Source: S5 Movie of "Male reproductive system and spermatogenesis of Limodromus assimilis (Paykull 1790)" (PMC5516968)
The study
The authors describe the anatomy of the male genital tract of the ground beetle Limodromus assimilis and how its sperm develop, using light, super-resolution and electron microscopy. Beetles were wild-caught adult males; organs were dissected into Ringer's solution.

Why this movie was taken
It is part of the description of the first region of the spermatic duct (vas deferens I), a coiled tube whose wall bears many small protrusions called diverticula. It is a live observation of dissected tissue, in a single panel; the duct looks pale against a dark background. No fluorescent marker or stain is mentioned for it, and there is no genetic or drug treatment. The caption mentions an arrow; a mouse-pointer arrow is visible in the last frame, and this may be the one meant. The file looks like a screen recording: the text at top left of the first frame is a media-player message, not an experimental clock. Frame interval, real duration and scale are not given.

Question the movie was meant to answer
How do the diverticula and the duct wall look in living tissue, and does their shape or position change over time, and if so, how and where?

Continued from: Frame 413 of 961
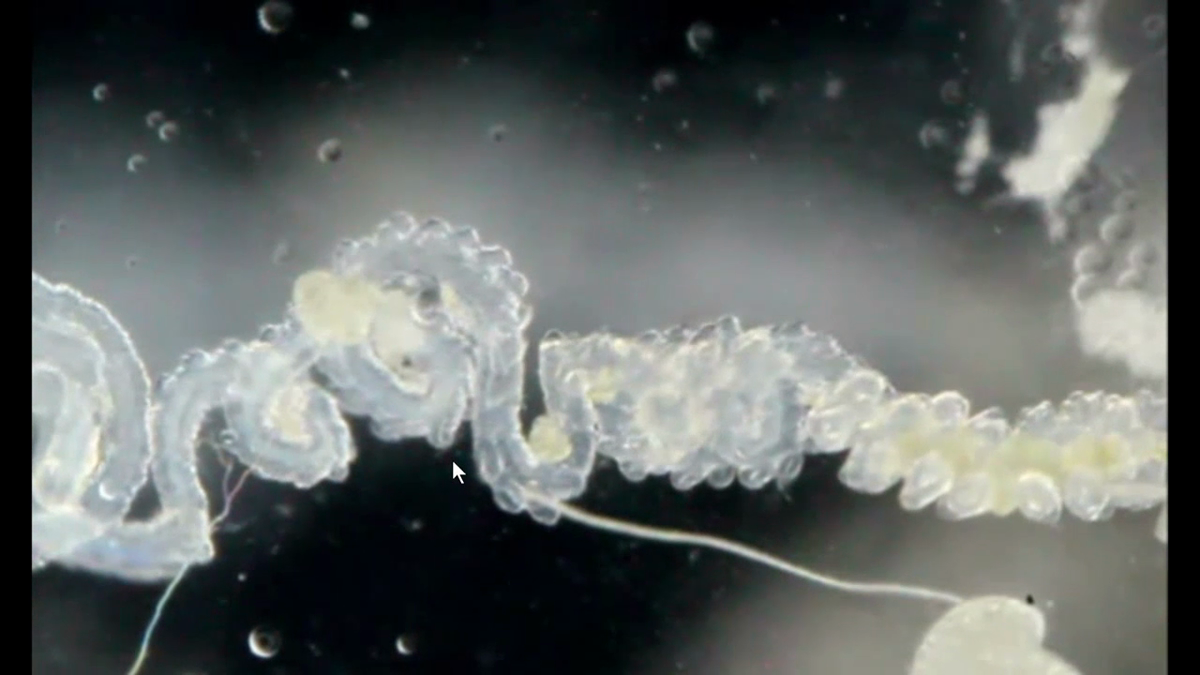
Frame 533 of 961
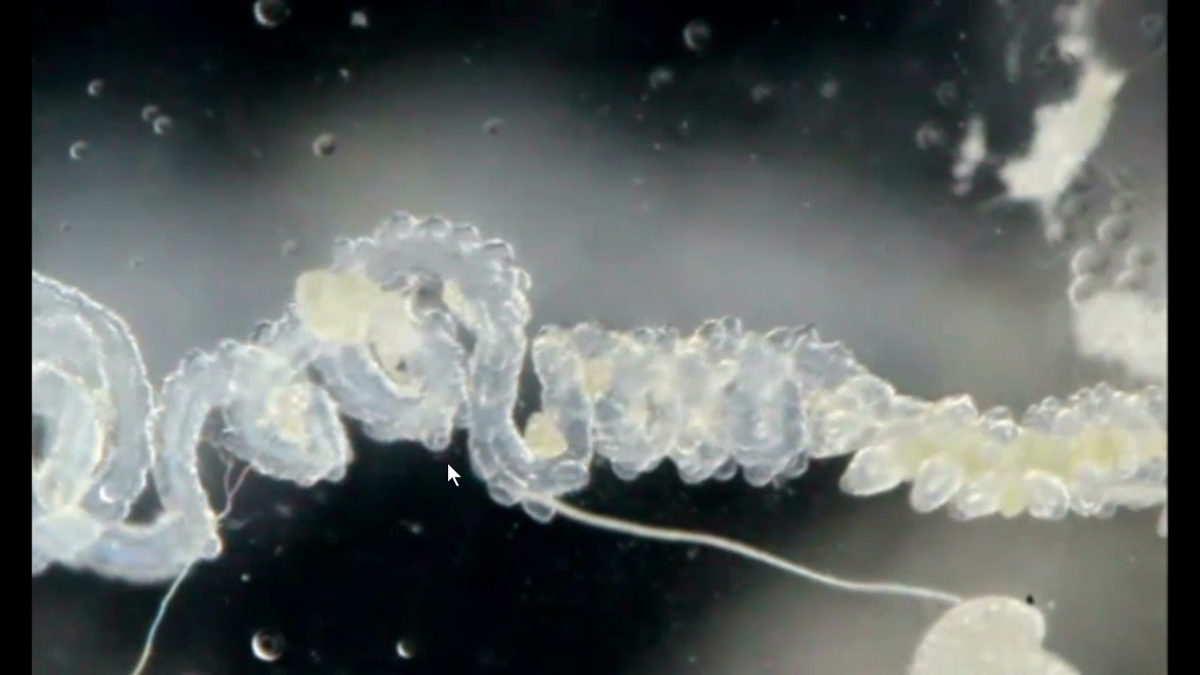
The tight coil now reorganises internally while its overall height barely changes, as expected if the packed loops slide or roll against one another. At first its centre is a diffuse yellowish mass; by the end, grey-blue turns stand out as separate transverse bands with deeper notches between them. Local wall contraction could do this, though a small focus shift may sharpen some boundaries.

The arch side makes a full excursion meanwhile. Before mid-interval the arch, its lobe, the descending limb and above all the inner loop sway away from the coil, the inner loop by roughly two fifths of the limb's width; they then swing back, the inner loop not completely. Bubbles above the arch move the same way but far less, so currents alone do not explain it. The gap between the coil and limb widens with this sway, then almost closes near its upper end. By the close the limb has changed from nearly straight to slanted and curved, and a cleft has opened between its upper part and the inner loop, a bending within one limb that drift would not produce.

At the junction, a lower diverticulum changes gradually from a broad face to a long, pointed profile, while those above flatten from view. Their opposite changes favour rolling of the wall over general swelling, but stretching of that pocket remains possible. The thread's attached body stays still.

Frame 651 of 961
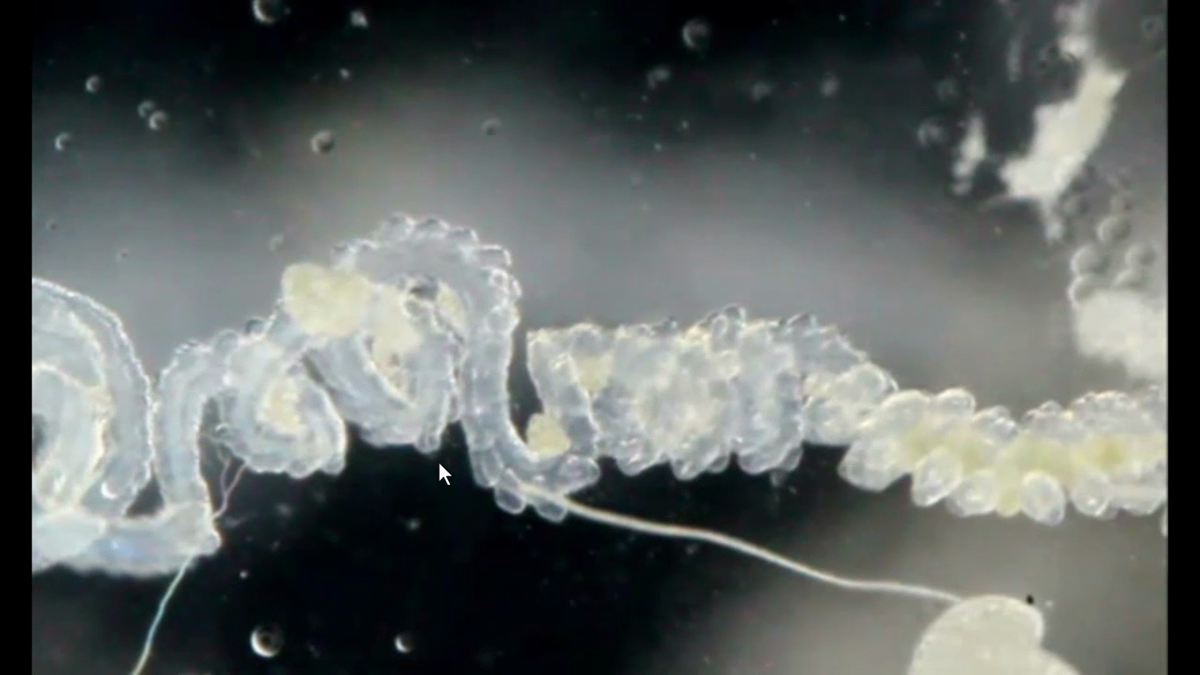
The junction between the tight coil and the yellowish stretch goes through a nearly complete bending cycle, as expected if wall muscle shortens and then lets go. A space opens early between the coil's last turn and the junction pockets while the sloping upper loop draws out long and smooth. This shape holds through mid-interval. Late on, the space largely closes, the sloping loop shortens, and the coil's lower edge and the near yellowish stretch rise together.

The junction diverticula turn separate and elongated while the space is open, then show rounder faces again as it closes. Their reversible change in step with the wall supports passive carriage over lasting swelling or emptying, though brief stretching is possible. Within the coil, the transverse bands give way to a diffuse yellowish centre, so the earlier rearrangement also largely reverses.

The arch, its lobe and the upper descending limb end farther from the coil, while the limb's foot ends nearer to it, so the limb pivots. Bubbles shift the same way as the arch but much less than the lobe or limb, so currents may add to this movement without accounting for it. The thread's attached body stays still.

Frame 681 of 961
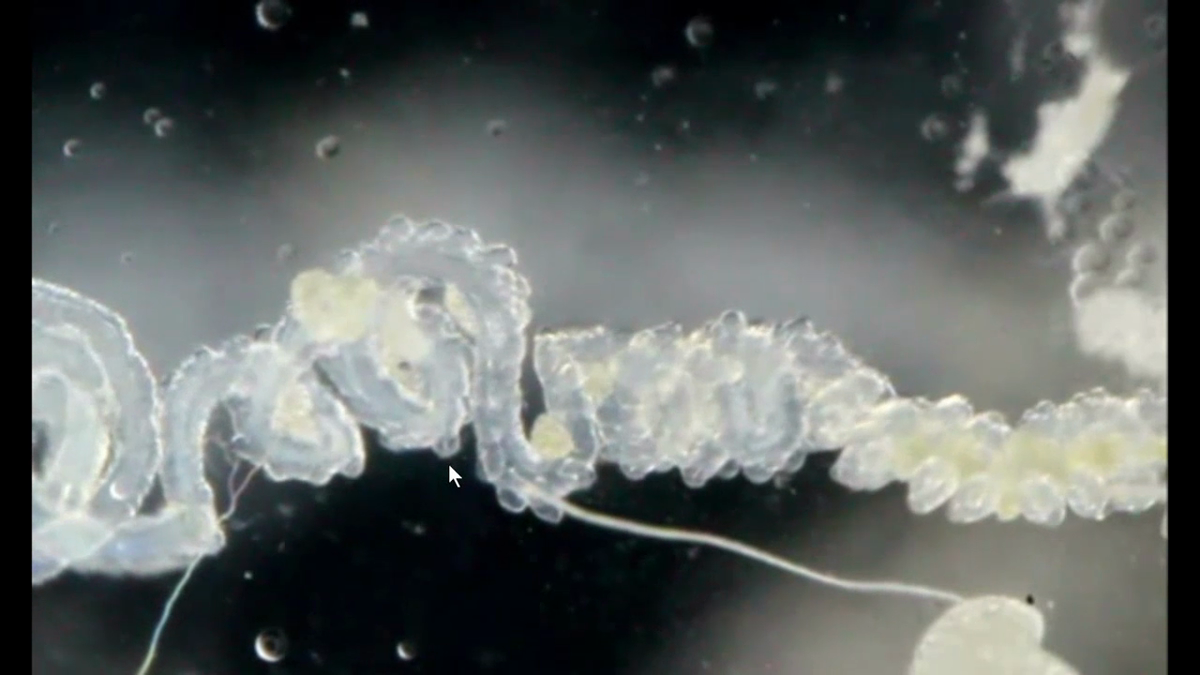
The bend around the arch swings back toward the tight coil, reversing its last displacement, as expected if wall muscle is still shortening and releasing. The movement builds gradually and increases down the hanging loops: the arch and its lobe shift modestly, while the lower edges of the inner and neighbouring loops swing about twice as far. Bubbles drift the same way but less, so currents may add to this movement without readily explaining the difference. The descending limb pivots, its upper part moving while its foot, where the long thread joins, stays almost fixed; the thread may tether it there.

The projecting diverticulum rides along with the inner loop and stays rounded, again pointing to passive carriage.

Beyond the coil, the whole yellowish stretch slides the opposite way, toward the coil, its far part at least as much as its near part, and the junction pockets crowd closer. The two halves of the duct thus converge, which neither a common drift nor a single current would produce; shortening somewhere between them is the simplest explanation. Grey-blue bands reappear in the junction side of the coil, probably as its turns roll, though focus could contribute.

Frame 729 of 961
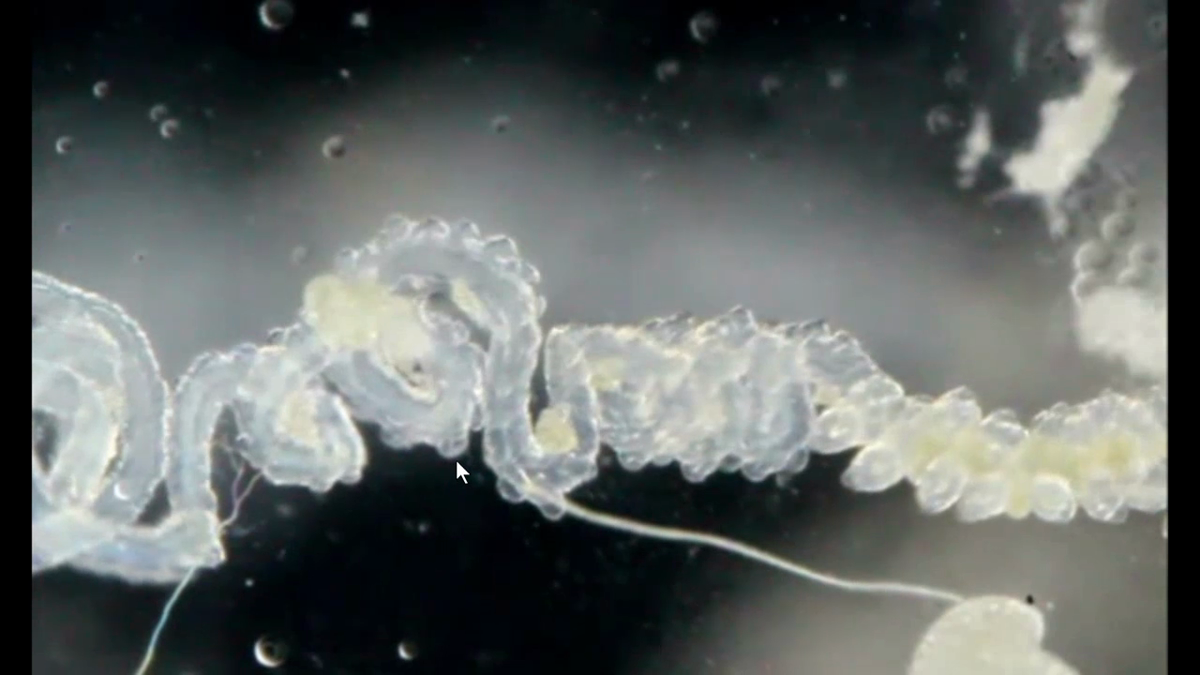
Most of the duct now shifts in one direction: the arch side continues toward the tight coil, and the coil and the yellowish stretch beyond it move the same way, undoing the stretch's last slide toward the coil. The shift is about a fifth of the limb's width. Bubbles above the arch follow about half as far while the thread's attached body stays still, so general displacement by a current, or a pull from duct outside the view, explains this part better than many separate contractions.

Some local deformation remains. The inner loop's lower edge lags, easing back before swinging late, and the neighbouring loop ends almost where it began, so the arch side now outruns the hanging loops, reversing the previous pattern. The descending limb again pivots above its nearly fixed foot, and the cleft beside the coil narrows. This could still reflect wall muscle acting at particular bends.

The junction first crowds closer as the near pockets rise against the coil, then reopens: the pockets separate, and a notch deepens along the stretch's upper edge. Release or bending of the wall could spread them. They stay rounded, so emptying is not evident. The coil's bands blur again, through rolling or focus.

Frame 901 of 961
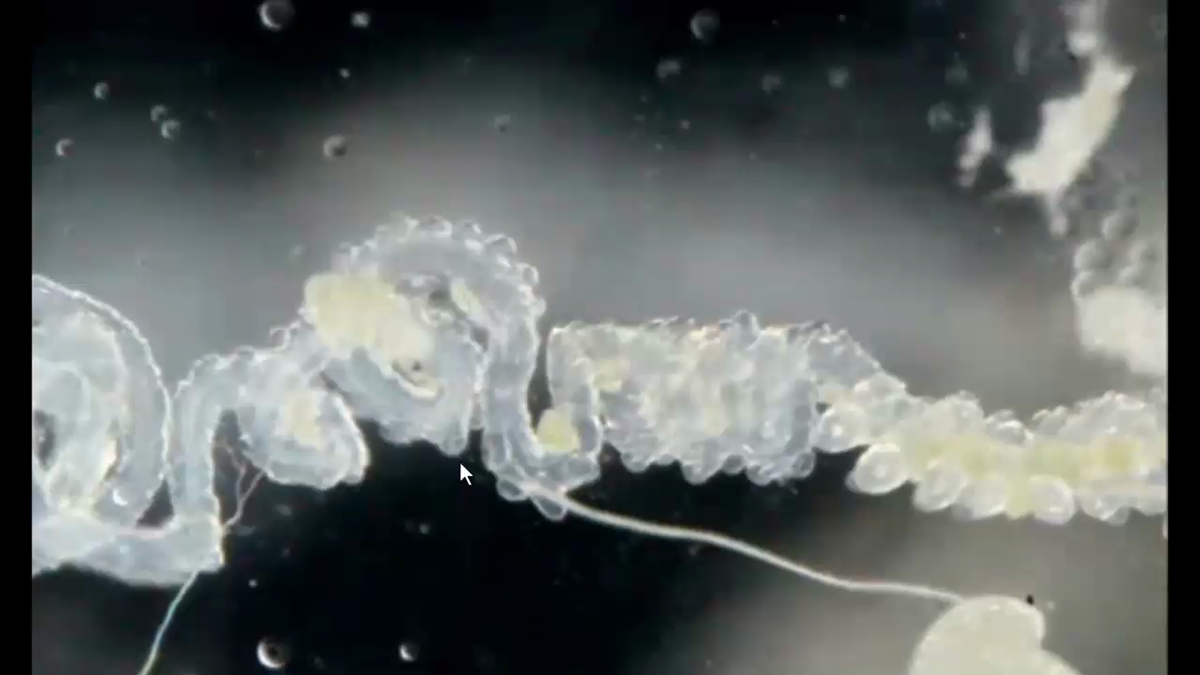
The tight coil and the neighbouring yellowish stretch make one more small adjustment early in the interval, most likely a slight roll of the wall. The coil's lower diverticula turn from ragged into rounder, more separate outlines, and a grey-blue turn near the junction becomes clearer. The first large lower pocket beyond the junction shows a broader, rounder face without obvious emptying, while the notch in the stretch's upper edge becomes shallower. These coordinated changes again suit passive carriage, although focus could sharpen the coil's interior. The large outer loop and the segment beneath it also settle slightly.

From about frame 753 neither wall nor diverticula change. The bubbles stop too, and so does the fine flicker of the empty background, which a live recording of a resting duct would still show. Playback has therefore almost certainly stopped on one held picture. The long stillness is not evidence that the muscle has paused, relaxed, fatigued or died; it carries no information about motility.

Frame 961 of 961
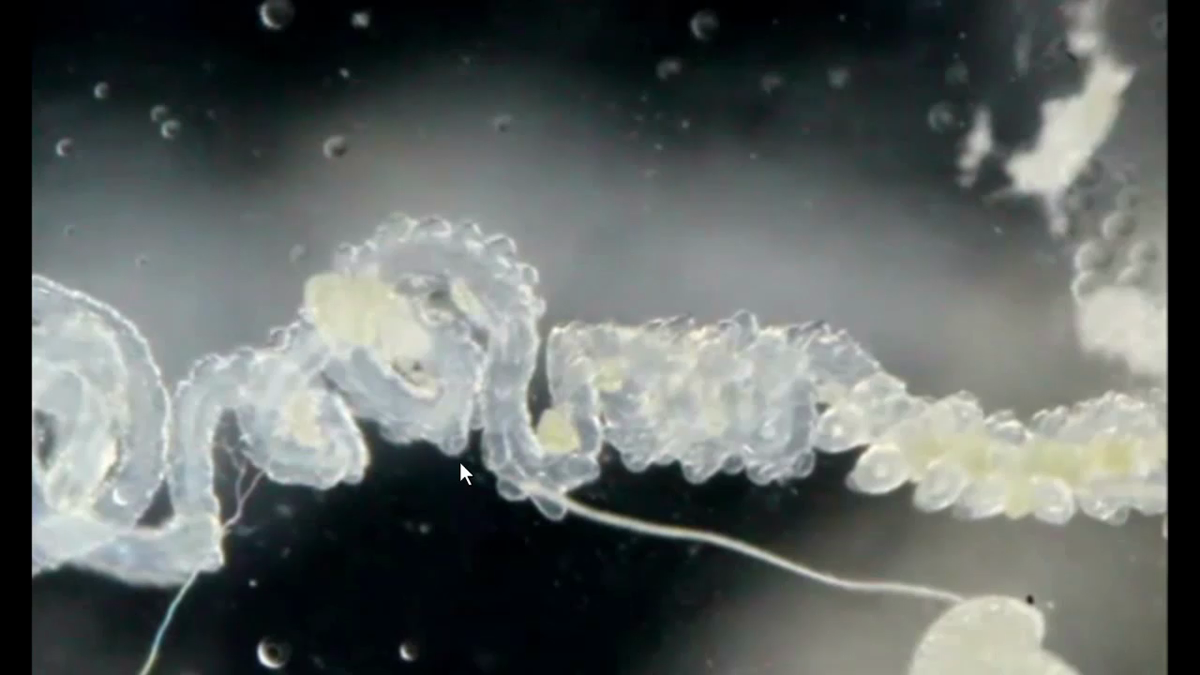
No further duct activity is recorded. The arch, tight coil and yellowish stretch hold exactly the positions they had when playback stopped, and the diverticulum beside the pointer, at the inner loop's lower edge, keeps its rounded outline. The slight crispening of surface texture comes without any shift of the wall, so it is not a tissue response. Bubbles and background are held in the same way, so these frames say nothing about whether the duct was quiet or could contract again.

The evidence for motility therefore rests on the earlier, repeatedly reversing local bends and rolls. Those suit wall muscle shortening and releasing, with currents adding to some shifts, especially around the arch. The diverticula mostly changed position and profile as the wall carried them; none clearly emptied or contracted by itself, though brief stretching at the junction remains possible. Whether this movement mixes or transports sperm cannot be judged, because the luminal contents were never seen moving.

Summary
Vas deferens I carries sperm from the testis toward the lower ducts; its diverticula enlarge its wall and may secrete, take up or hold material. In the ground beetle Carabus lefebvrei the corresponding region secretes the material to which sperm heads attach, and it has a basal muscle layer [PMC11594339]. Muscle is the likeliest driver here, though it was never seen. Real times are unknown, so I use frame numbers.

The duct bent and rolled locally from frames 1–85. The tight coil lifted by frame 109, settled by 141, rose by 193, dropped by 357 and rose again by 413. The inner loop swung away from the descending limb by 109, returned by 193, swung away suddenly by 231, and came back by 295–333. It repeated a smaller swing between 413 and 533. Coil turns rearranged by 533, then largely reverted by 651 as the junction with the large-pocketed stretch opened and closed. By 681 the arch side and the stretch converged; by 729 most of the duct shifted one way together. Playback froze near frame 753, so the later stillness is not biology.

The thread's attached body stayed still, which rules out movement of the camera or stage. Bubbles above the arch swayed with the arch side, usually less far, so currents, or fluid pushed by the tissue, share in that movement. The coil's lifts had no such match in the bubbles and are the clearer sign of contraction. The duct also crept, ending displaced by nearly half a limb's width.

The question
The movie answers partly. In living tissue, the wall is a translucent coiled tube bearing smooth, rounded, apparently fluid-filled diverticula. Their position and profile clearly change: the coil's lower pockets stand out until about frame 141, look short at 193–231, longer and more separate at 357, short again at 413 and longer again at 533. Pockets at the inner loop's lower edge and at the junction also change.

Neighbours mostly keep their order and move with the wall, so passive carriage explains most of this. The pocket near the pointer projects at 45–109, is nearly flush at 141, projects at 193, looks broad and low near 275–291, and is distinct again from 333, including 651. Rotation could explain that, but its own shortening cannot be excluded. No travelling constriction was seen: the descending limb kept nearly the same width wherever it could be measured, and coil and stretch rose and fell almost together. Contraction rate and luminal transport remain unanswered.

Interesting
1. Repeated motility in a dissected duct. Reversing movements of the coil (frames 109–413) suggest, if muscle drives them, that the duct needs no signal from the central nervous system. In a blood-feeding bug, ring muscle surrounds the vas deferens, and isolated seminal vesicles and ejaculatory ducts contract spontaneously about six times a minute [PMC10146185]. I am fairly sure of local movement, less of its cause. Test: timed recording with fluid held still, calcium-free saline or nerve blockade, and phalloidin staining for muscle.

2. Regional difference in diverticula. Pockets beyond the tight coil are larger and more crowded, around a dense core, than those on the exposed loops. This could mark separate secretory or storage zones. The difference is clear; its function is a guess. Test: serial sections, secretory stains and sperm counts along the duct.

3. Reversible reshaping at the junction. A pocket becomes long and pointed by frame 533, and junction pockets look rounder again by 651. Stretching during bending might exchange fluid with the lumen. My confidence is low, because rotation fits too. Test: three-dimensional live imaging with luminal dye or labelled sperm, measuring pocket volume.

